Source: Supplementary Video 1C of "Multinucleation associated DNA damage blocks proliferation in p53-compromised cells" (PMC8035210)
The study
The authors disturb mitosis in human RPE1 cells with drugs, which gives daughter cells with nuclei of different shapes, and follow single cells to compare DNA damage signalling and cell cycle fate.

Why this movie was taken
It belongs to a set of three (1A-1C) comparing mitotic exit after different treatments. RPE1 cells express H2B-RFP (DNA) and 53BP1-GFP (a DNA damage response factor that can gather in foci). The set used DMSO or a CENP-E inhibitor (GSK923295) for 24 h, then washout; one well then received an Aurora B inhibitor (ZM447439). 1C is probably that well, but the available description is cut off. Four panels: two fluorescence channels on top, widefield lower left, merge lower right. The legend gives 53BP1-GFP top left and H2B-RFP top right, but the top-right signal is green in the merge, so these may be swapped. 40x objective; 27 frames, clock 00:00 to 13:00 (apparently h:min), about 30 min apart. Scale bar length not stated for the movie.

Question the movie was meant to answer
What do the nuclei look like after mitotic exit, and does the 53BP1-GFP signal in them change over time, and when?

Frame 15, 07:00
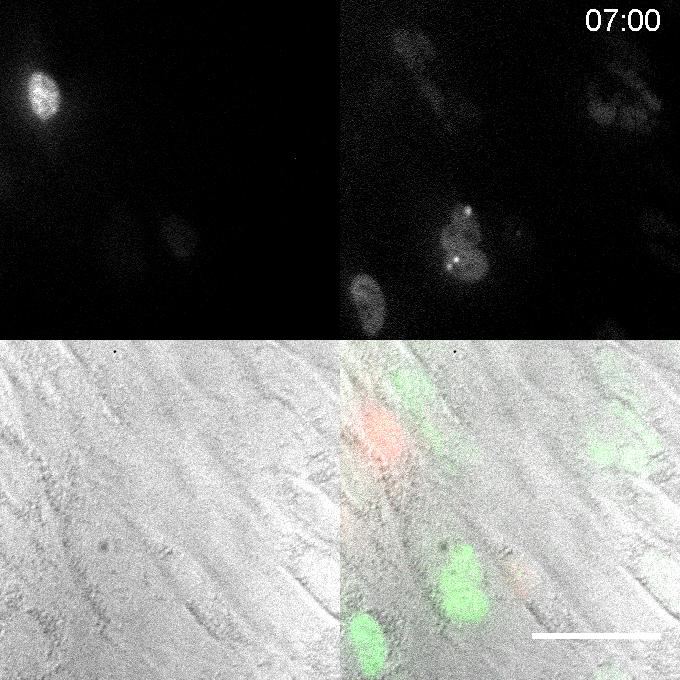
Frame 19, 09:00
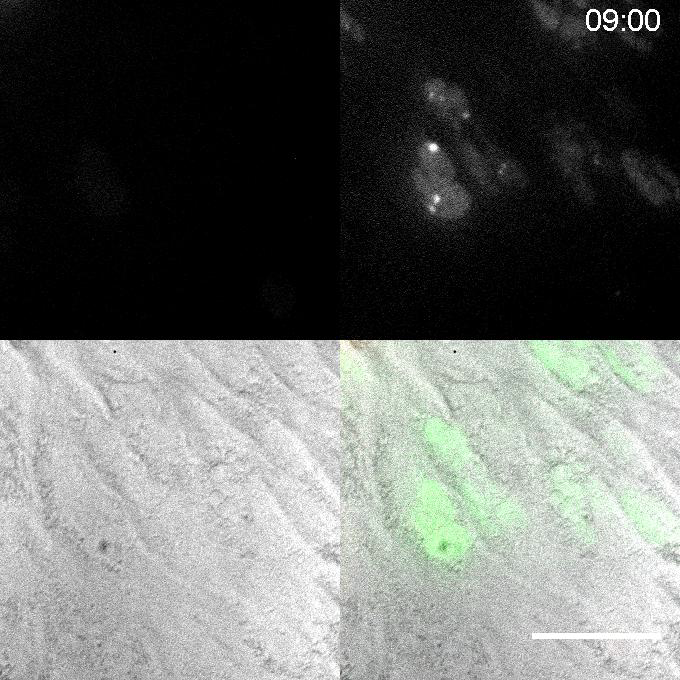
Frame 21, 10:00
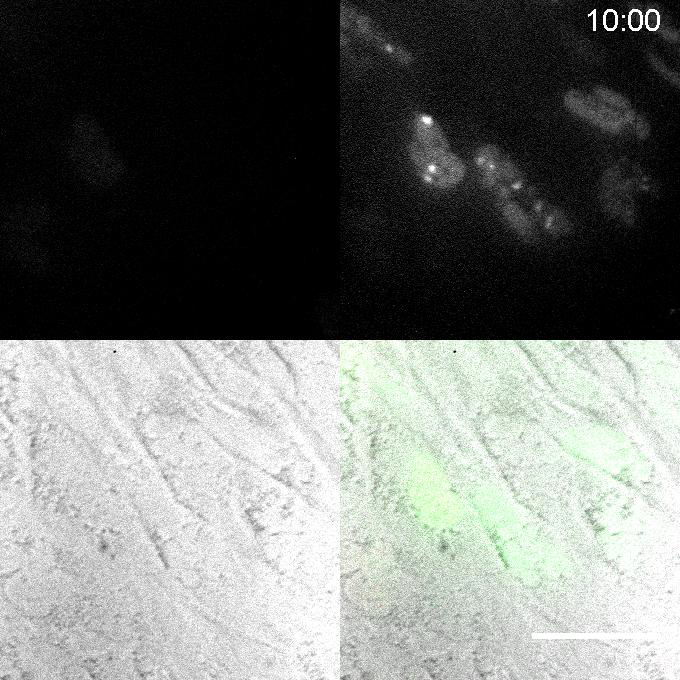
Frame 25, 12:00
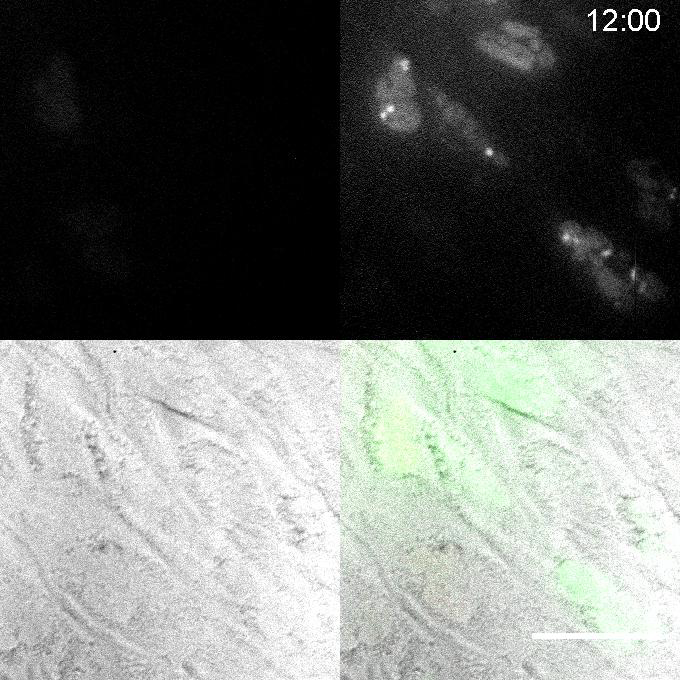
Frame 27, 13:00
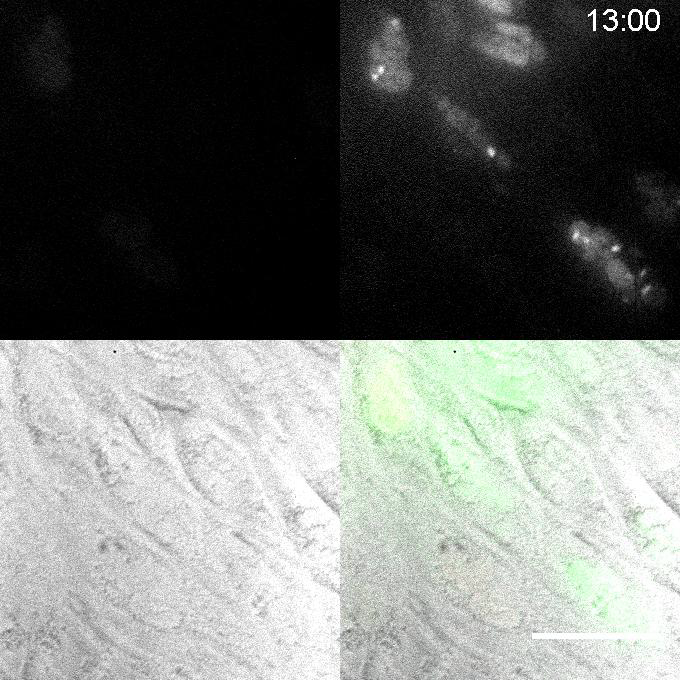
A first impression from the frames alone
Foci occupy some lobes and the gap border, while a neighbouring lobe of the same nucleus stays clear. Seen: from 09:30, foci lie in the upper lobe and in a row along one arm beside the gap, while the opposite lower lobe has similar diffuse 53BP1 and no clear focus. Both lobes share one cytoplasm and moment of exit. Inference: damage or its signalling may be local to a lobe, depending on which chromosomes it holds, how its envelope formed or how strained the chromatin is. This within-cell comparison controls for expression better than comparing cells.

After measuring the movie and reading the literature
Damage spots skip one nuclear lobe, temporarily
In one drug-treated cell with a multi-lobed nucleus, spots of a DNA-damage protein sat in some lobes but not in one neighbouring lobe for about three hours, yet that lobe showed weak spots at the end and the earlier absence is no more than chance could give.

What cannot be tested comes first: this movie has no per-lobe DNA, lamin, gamma-H2AX or z-stack, and the cell shows no H2B-RFP. No cause of any difference between lobes is tested, and everything concerns one nucleus.

A cell forced out of mitosis with an Aurora B inhibitor after CENP-E inhibition forms a nucleus of several lobes round a dim gap. The first reader saw 53BP1 foci in some lobes while the lower lobe stayed clear, and suggested damage local to lobes.

The pattern is seen in 6 of the 8 stated frames. From 09:30 to 12:00 the upper lobe, the arm and the distal lobe carry foci (local excess 41-98), while the lower lobe stays at 21-29 despite diffuse 53BP1 at 0.7-0.9 of the upper lobe's. Foci half as bright as the midline focus would have been found; faint ones only 50-84% of the time. Foci had already begun at 08:30.

At 12:30 and 13:00 the lower lobe shows two weak peaks in each frame (32-44), as it moves or turns into the former gap. The paper's Fig. 2a, which shows this cell, has a streak there at 12:30. Edge widths do not show the lobe coming into focus, so I lowered that rival, but rotation remains open.

The earlier absence is not surprising. The lobe is about a quarter of the nucleus by area and signal, and 5-7 foci would miss it 13-27% of the time, or 8-17% if its share is 0.30. In Video 1B the one informative cell has foci in both lobes. Against my reading, arm and distal lobe hold somewhat more foci than their share (post hoc P 0.07-0.22), and two cells with one or two foci have them on one side only.

Small-number scatter is the best account (about 0.65); lobe-specific damage is possible (about 0.15) without direct support. A shortage of 53BP1 in the clear lobe is contradicted by its diffuse signal.

The paper pictures the cell and counts foci per nucleus, up to 6 in such cells (Supplementary Fig. 5d), and says gamma-H2AX is in 'most of the compartments'. It does not score 53BP1 per lobe. Elsewhere, foci in blebbed nuclei were randomly distributed, and chromosome identity sets micronuclear envelope stability. What is left as new is a lag in one lobe of one cell, within chance. Per-lobe z-stacks with DNA and lamins in many cells would decide.

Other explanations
1) Foci hidden by focus or overlap until 12:30. For: foci appear together with a change in lobe shape and brightness; faint foci are only 50-84% recoverable. Against: half-bright foci would have been found; the lower lobe's outer edge does not sharpen (80-20 width 7-11 px in frames 20-25, 10.5-11.5 in 26-27) and is no blurrier than the upper lobe's in frames 21-27 (hand-placed profiles, noisy); widefield sharpness has no step. Rotation remains possible. About 0.15 as sole cause.
2) True lobe-specific damage or signalling. For: arm plus distal lobe hold more foci than their share, P 0.07-0.22, post hoc; the clear lobe lags by about 4 h. Against: not beyond chance, late gain, no repeat in 1B's tracked cell; mechanism untested. About 0.15.
3) Two overlapping nuclei or cells. Parts move together from about 06:00 and the authors treat them as one daughter; shared cytoplasm not proven. About 0.05.
4) Lack of 53BP1 in the clear lobe: contradicted by its diffuse signal.

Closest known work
Nearest: PMC8035210 (source, opened). Same cell, pictured in Fig. 2a; gamma-H2AX in most, not all, compartments; compartment heterogeneity in p21 and transcription. Left as new: only a per-lobe 53BP1 timing in one cell, not beyond chance.
PMC12669966 (opened at passages): 53BP1/gamma-H2AX foci raised in blebbed nuclei, randomly distributed and not consistently in the bleb; differs in being MEF/HT1080 blebs.
PMC8605325 (opening read): in RPE-1 micronuclei, chromosome identity sets envelope stability; makes lobe-specific damage plausible, but concerns micronuclei and rupture.
PMC13672370 (passages): slippage deforms nuclei; damage inversely correlated with deformation; not per lobe.

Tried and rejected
Frame-22 lobe masks carried into frames 26-27 put the lower lobe's new focus in the 'gap'; redrawn by hand. DNA normalisation by H2B: no signal in this cell. 53BP1 shortage in the clear lobe: contradicted. Defocus as main cause: edge widths gave no support, though they are noisy (frame 20 upper edge, 2-5 px, is inconsistent with later frames). Other multilobed nuclei in 1C: the bright bilobed cell has foci at its upper tip and at the left side of its lower part; lobe assignment too ambiguous to count. 1B counts used only for presence in both lobes.

